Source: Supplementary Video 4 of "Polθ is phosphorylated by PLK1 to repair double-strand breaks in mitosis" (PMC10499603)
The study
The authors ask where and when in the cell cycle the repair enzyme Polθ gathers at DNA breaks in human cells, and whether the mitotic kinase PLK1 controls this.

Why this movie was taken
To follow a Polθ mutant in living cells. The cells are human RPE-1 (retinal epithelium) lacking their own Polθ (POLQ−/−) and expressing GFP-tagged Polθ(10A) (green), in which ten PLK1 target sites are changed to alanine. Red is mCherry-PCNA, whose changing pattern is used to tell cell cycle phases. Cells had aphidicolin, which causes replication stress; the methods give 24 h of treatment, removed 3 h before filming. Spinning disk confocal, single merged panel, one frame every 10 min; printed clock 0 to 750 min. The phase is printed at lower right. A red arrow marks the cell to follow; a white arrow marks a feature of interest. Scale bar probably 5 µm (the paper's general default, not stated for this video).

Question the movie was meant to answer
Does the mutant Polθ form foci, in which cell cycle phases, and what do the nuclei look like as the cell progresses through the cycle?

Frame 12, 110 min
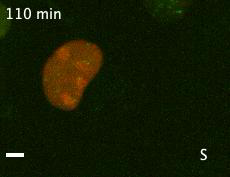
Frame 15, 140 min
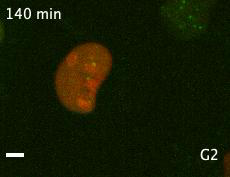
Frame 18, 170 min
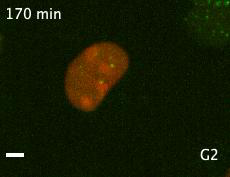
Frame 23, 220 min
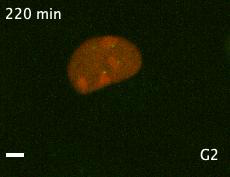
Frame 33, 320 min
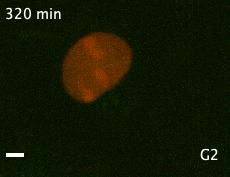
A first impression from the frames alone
PCNA bodies last all of labelled G2, collapse at envelope breakdown and rebuild in early G1. Frames: after the rim pattern ends at about 80 min, the same four patches keep their order through more than five hours of labelled G2. They nearly vanish at 460-470 min, and patches are back by 520 min. A neighbour (430-490 min) and its probable daughter (590-620 min) also show them. Established: PCNA is usually uniform in G2 and early G1, and nucleoli disassemble in mitosis and reform in early G1. Inference: PCNA is being held in nucleoli or a perinucleolar compartment. Alternatives are a tagged-protein artefact or long-lived PCNA on under-replicated DNA. If patches like these are mistaken for replication, they could blur PCNA-based phase calls.

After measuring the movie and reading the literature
Red PCNA marker forms nucleolus-like patches outside replication
In three of the five cells followed through labelled G2 in these movies, the red PCNA marker stays in a few broad patches through G2 and loses them as the nucleus opens for division; they look most like nucleoli collecting the tagged marker, but nobody has tested what they are.

What cannot be tested comes first. These movies have no nucleolar marker, EdU, photobleaching or NLS-free control, so the identity and cause of the patches remain inference.

PCNA is the ring that holds polymerases on DNA, and its fluorescent form is used as a phase clock: punctate in S, even in G2 and G1. The first reader saw that it is not even here, and that is right. In the main cell four patches keep their order from 80 to 430 min, at 1.27-1.81 times the nuclear median. Contrast is flat to about 320 min and rises to 1.77 at 450. Three patches are still there at 460 min, after red has started to leak into the cytoplasm; they are gone at 470 and back in both daughters at 520.

The pattern repeats, but not everywhere. Patches fill labelled G2 in 3 of 5 followed cells, are lost in 3 of 3, and return clearly in 4 of 6 daughters. Video 1's G1 cell and Video 5 show none clearly. Video 3's dim followed cell lacks them in early G2 (1.13-1.16) but shows a bright region at 610 min (1.73), so I no longer lean on marker brightness.

Aphidicolin and the mutant Polθ are not needed: the last pre-mitotic stills in Extended Data Fig. 8a show blobs in 4 of 4 cells, 2 untreated. Breadth, stability and mitotic timing suit nucleoli. The marker was made from mCherry-PCNA-19-SV40NLS-4, randomly integrated and sorted; basic sequences favour nucleoli and an NLS can help. Antibody-stained PCNA in Extended Data Fig. 1k has no bright patches in 4 of 4 G1 nuclei, which points to the reporter, though images are tiny, methanol fixed and lack G2.

I put nucleolar enrichment at 65%, and the reporter as its main cause at 45% overall. Clamps left on DNA stay at 18%: the short survival after leakage and the late rise suit them, while untreated cells and rapid return do not. Thickness or condensation (10%) may explain part of the late rise, because green rises too.

The source paper shows the blobs without comment in what I read. I found no paper on this reporter in nucleoli; the search covers open literature only. What is left as new is timing and cell-to-cell variation of a likely reporter habit. It is a caution for automated phase calls, not a finding about DNA repair; the printed phase labels in this movie were not misled.

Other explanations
1. PCNA left on under-replicated DNA or heterochromatin, or residual late-S synthesis (about 18%). For: aphidicolin in the main movie; patches already visible as the rim pattern fades at 80 min; they outlast the first leakage of red at 450 min, as bound protein would; contrast rises before mitosis. Against: blobs in 2 of 2 untreated cells in Extended Data Fig. 8a; back in both main daughters by 520 min; broad and smooth. Not excluded: no EdU or FRAP.
2. Nuclear thickness, chromatin condensation or focus (about 10%). For: the late rise from 350 min comes with shape change, and green p98 rises too (1.25 at 350, 1.59 at 450); the dim Video 3 cell at 610 min may be this. Against: four interior patches keep their order through rotation for hours before.
3. Compression, saturation or bleed-through (about 3%). Video 3 has ring-and-block artefacts on green foci, but the broad patches in main are not at green foci.
4. Another body or unknown (about 4%).

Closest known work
Nearest: PMC10499603 (source, opened): same marker and cells, blobs in Extended Data Fig. 8a without comment. Left as new here: only their persistence, timing through mitosis and cell-to-cell variation.
PMC9659390 (opened, passages): basic residues give nucleolar partition, aided by an NLS. Same: proposed mechanism. Differs: trypanosomes, no PCNA.
PMC5464964 (opened, keyword passages, figures not seen): endogenous mRuby-PCNA as phase reporter, contrasted with overexpressed tags. No passage on nucleolar PCNA returned.
PMC11311332 (opened, keyword passages): endogenously tagged RIF1 and MCM6 around nucleoli, RIF1 pattern kept in G2. Differs: not PCNA.
PMC4448323 (opened): no match for nucleol.
PMC4956615 (not opened, abstract only): PCNA kept on DNA into G2/M in yeast lacking Elg1.

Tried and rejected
Need for aphidicolin or 10A: rejected. Polθ enrichment in patches: not claimed. 'Brighter cells have patches': withdrawn as evidence, since Videos 1 and 5 have bright nuclei without patches and the dim Video 3 cell reaches 1.73 at 610 min. Repeated frames: none. p98/median picks up strong late-S clusters in Video 1 (2.22), so low values are informative, but it cannot tell replication from nucleoli; values near 1.4 are ambiguous. Seven literature searches (19, 20, 26, 27, 31-33) and an eighth (35) found no paper on this plasmid in nucleoli; open PubMed Central only.

